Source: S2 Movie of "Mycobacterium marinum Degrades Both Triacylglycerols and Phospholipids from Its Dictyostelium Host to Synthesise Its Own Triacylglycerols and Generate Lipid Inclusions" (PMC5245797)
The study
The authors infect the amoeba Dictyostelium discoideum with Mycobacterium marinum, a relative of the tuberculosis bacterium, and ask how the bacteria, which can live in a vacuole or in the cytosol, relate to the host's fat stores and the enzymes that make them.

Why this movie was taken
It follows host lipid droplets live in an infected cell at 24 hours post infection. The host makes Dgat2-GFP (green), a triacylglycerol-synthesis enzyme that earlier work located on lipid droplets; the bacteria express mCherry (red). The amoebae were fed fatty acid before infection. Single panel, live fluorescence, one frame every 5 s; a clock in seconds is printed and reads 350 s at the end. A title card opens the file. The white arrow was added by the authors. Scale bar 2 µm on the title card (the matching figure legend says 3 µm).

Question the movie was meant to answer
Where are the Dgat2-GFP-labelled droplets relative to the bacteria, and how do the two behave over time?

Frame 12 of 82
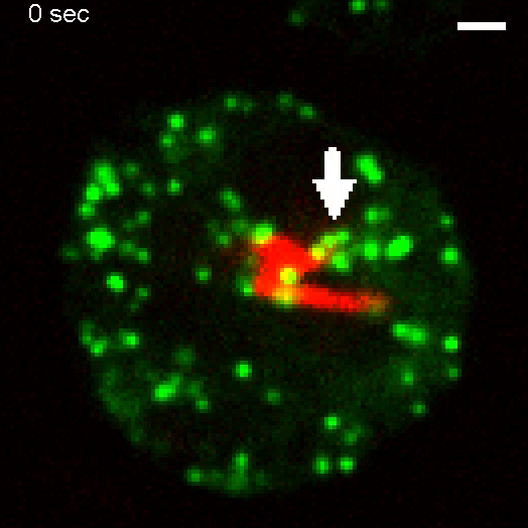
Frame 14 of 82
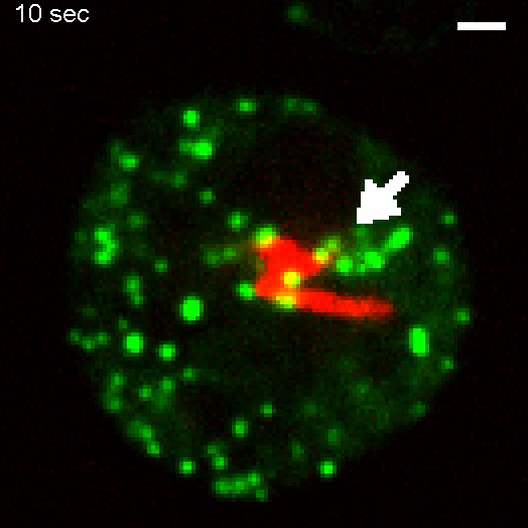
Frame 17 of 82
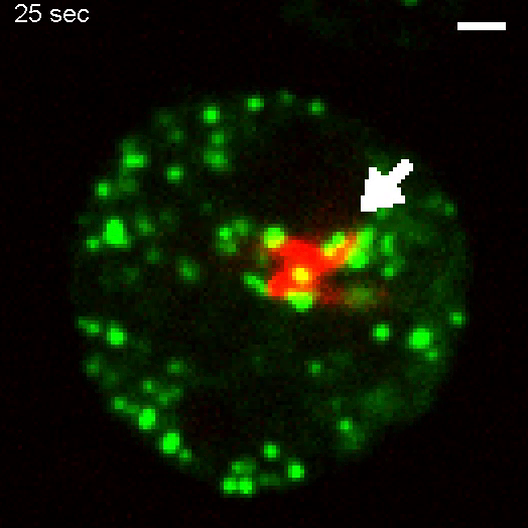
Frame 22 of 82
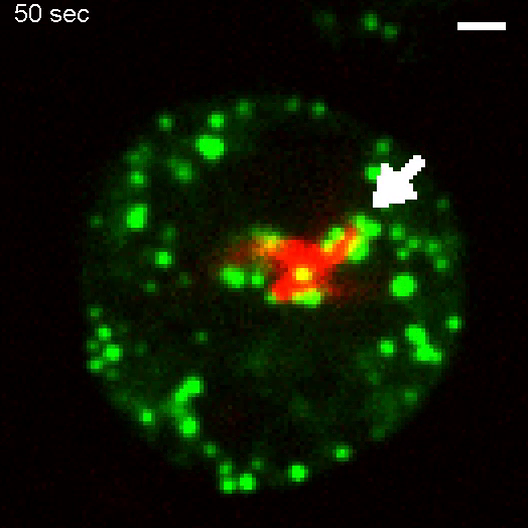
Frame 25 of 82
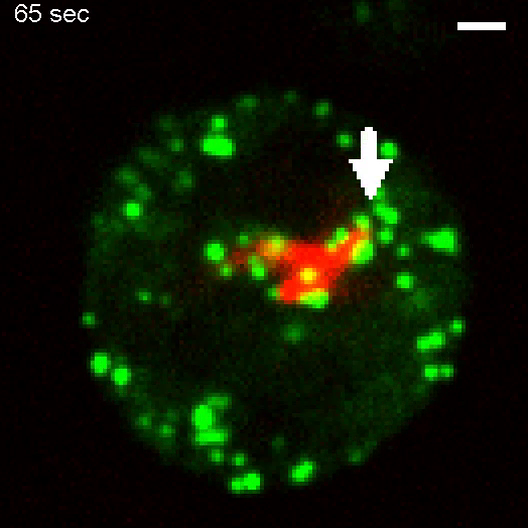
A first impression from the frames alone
One mycobacterium stays bare along its sides, with droplets only near its outer pole. This rod carries almost no Dgat2-GFP along its length at 0–10 s and again at 315–350 s, although its neighbour carried droplets on both flanks and the cytoplasm is full of them. In both periods, GFP does appear near the outer pole: a faint overlapping signal at 0 s, a faint patch where the fading arm ended at 25 s, and large bright droplets close to the tip from about 315 to 350 s, mostly across a small gap. Known background makes a difference between bacteria plausible: M. marinum can be vacuolar or cytosolic, and mycobacteria grow at, and secrete some factors from, their poles. It is a guess that the bare side reflects membrane state or surface chemistry, or that the pole is special. The pole also points toward the droplet-rich cell margin, so chance proximity could explain that part.

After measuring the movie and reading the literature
One bacterium stays bare; tip contact is unproven
In one filmed plane of one infected amoeba, one rod-shaped bacterium carries far fewer fat droplets than its crowded neighbour, but no fewer along its sides and no more at its tip than chance could give, and the paper already describes bare bacteria and droplet clusters at exposed tips.

The bacteria in this amoeba form a tangled group with several arms. The upper-right arm, marked by the authors, is crowded with Dgat2-GFP droplets; the long lower arm is not. The contrast is real: bright green fills 0-9% of the band around the lower arm and 35-53% around its neighbour.

The bare arm is nevertheless not exceptional. Virtual rods placed at random in the same cytoplasm have as little green about 30% of the time in both periods. Counting droplets gives P=0.29 early and 0.087 late. It is the neighbour that departs from chance (P=0.0027). So the movie shows one arm that attracts droplets and one that need not repel them. There is one bare and one decorated arm, in one plane of one cell. The bare arm also left focus for over three minutes and returned at another angle, so its identity is inferred.

The claim that droplets prefer its outer pole is not supported. A faint spot overlaps the tip at 0-5 s and is gone at 10 s. Late, bright droplets pass near but change from frame to frame. A droplet lay within 7 pixels of the tip in 3 of 4 early and 2 of 8 late frames, no more than chance even for tips matched for distance from the cell centre (P=0.54-0.84).

In S3, one coated and two bare bacteria share a cell. One bare bacterium has droplets at its lower end in 8 of 8 frames; the other has none nearby. This fits polar contact in one of two, but the end was picked after viewing and the frames are not independent.

The paper already reports the pattern. Citing this movie, it says droplets cluster at poles emerging from the vacuole. Fixed cells show droplets at regions free of the vacuole protein p80, poorly escaping RD1 bacteria gain few, and perilipin-coated bacteria have little Dgat2. Its model draws a droplet-capped rod protruding from a bundle. Related papers place ubiquitin, Atg8 and TrafE at poles.

Vacuole cover is my leading cause for the bare arm (about 40%), ahead of chance or plane sampling (35%), perilipin (15%) and another surface difference (10%). None can be tested here, because the movie has no vacuole or perilipin label and only one plane. What remains beyond the paper is a negative chance test on one rod.

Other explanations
(a) Exposed rod that is bare in this plane only by chance, or with droplets above or below. FOR: all chance tests above; droplets cross the rod's path as it leaves focus at 20-30 s. AGAINST: the neighbour is decorated in the same plane. About 35%.
(b) Perilipin already covers the rod and excludes Dgat2 (S1 Fig). FOR: labelled and unlabelled bacteria side by side. AGAINST: shown at 45 hpi; no perilipin label here. About 15%.
(c) Other surface difference, including polar chemistry. About 10%; no test here.
Separate questions: true polar attachment on this rod, about 15% (FOR: overlap at 0-5 s, paper's model, 8 of 8 frames on one S3 bacterium; AGAINST: P 0.54-0.84 here, 0 of 8 on the other S3 body). Early and late rods being different bacteria, about 25%.

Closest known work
Nearest: PMC5245797 (source, opened): same phenomenon, polar clustering and unequal labelling with p80, RD1 and Plin evidence; it does not single out this rod or test position against chance. PMC6329560 (opened): ubiquitin and Atg8 mark fully exposed M. marinum poles, ESCRT lies nearer membrane remnants; different markers, no droplet position in passages read. PMC10181826 (opened): nearly 80% of TrafE recruitment is near poles, reduced in the RD1 mutant; different protein. Barisch 2015 (Cell Microbiol), cited by these, was not found by search and not opened. Left as new: only the chance test on one rod, which is negative.

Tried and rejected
Dropped: first decorated-arm count, axis pulled into the saturated aggregate. Refitted counts were only 1-2 because touching droplets merge, so green area was used and given its own null. Per-frame nulls were replaced by windowed and radius-matched ones. S3 null: lower end, P=0.014 at 5 px and 0.060 at 7 px, is not relied on, because the pole was chosen after viewing, 8 frames over 14 s are not independent, and the cell mask is poor (it ran to the image edge). Not runnable: 3D contact, membrane or perilipin state, bacterial identity. Four searches found no closer paper.

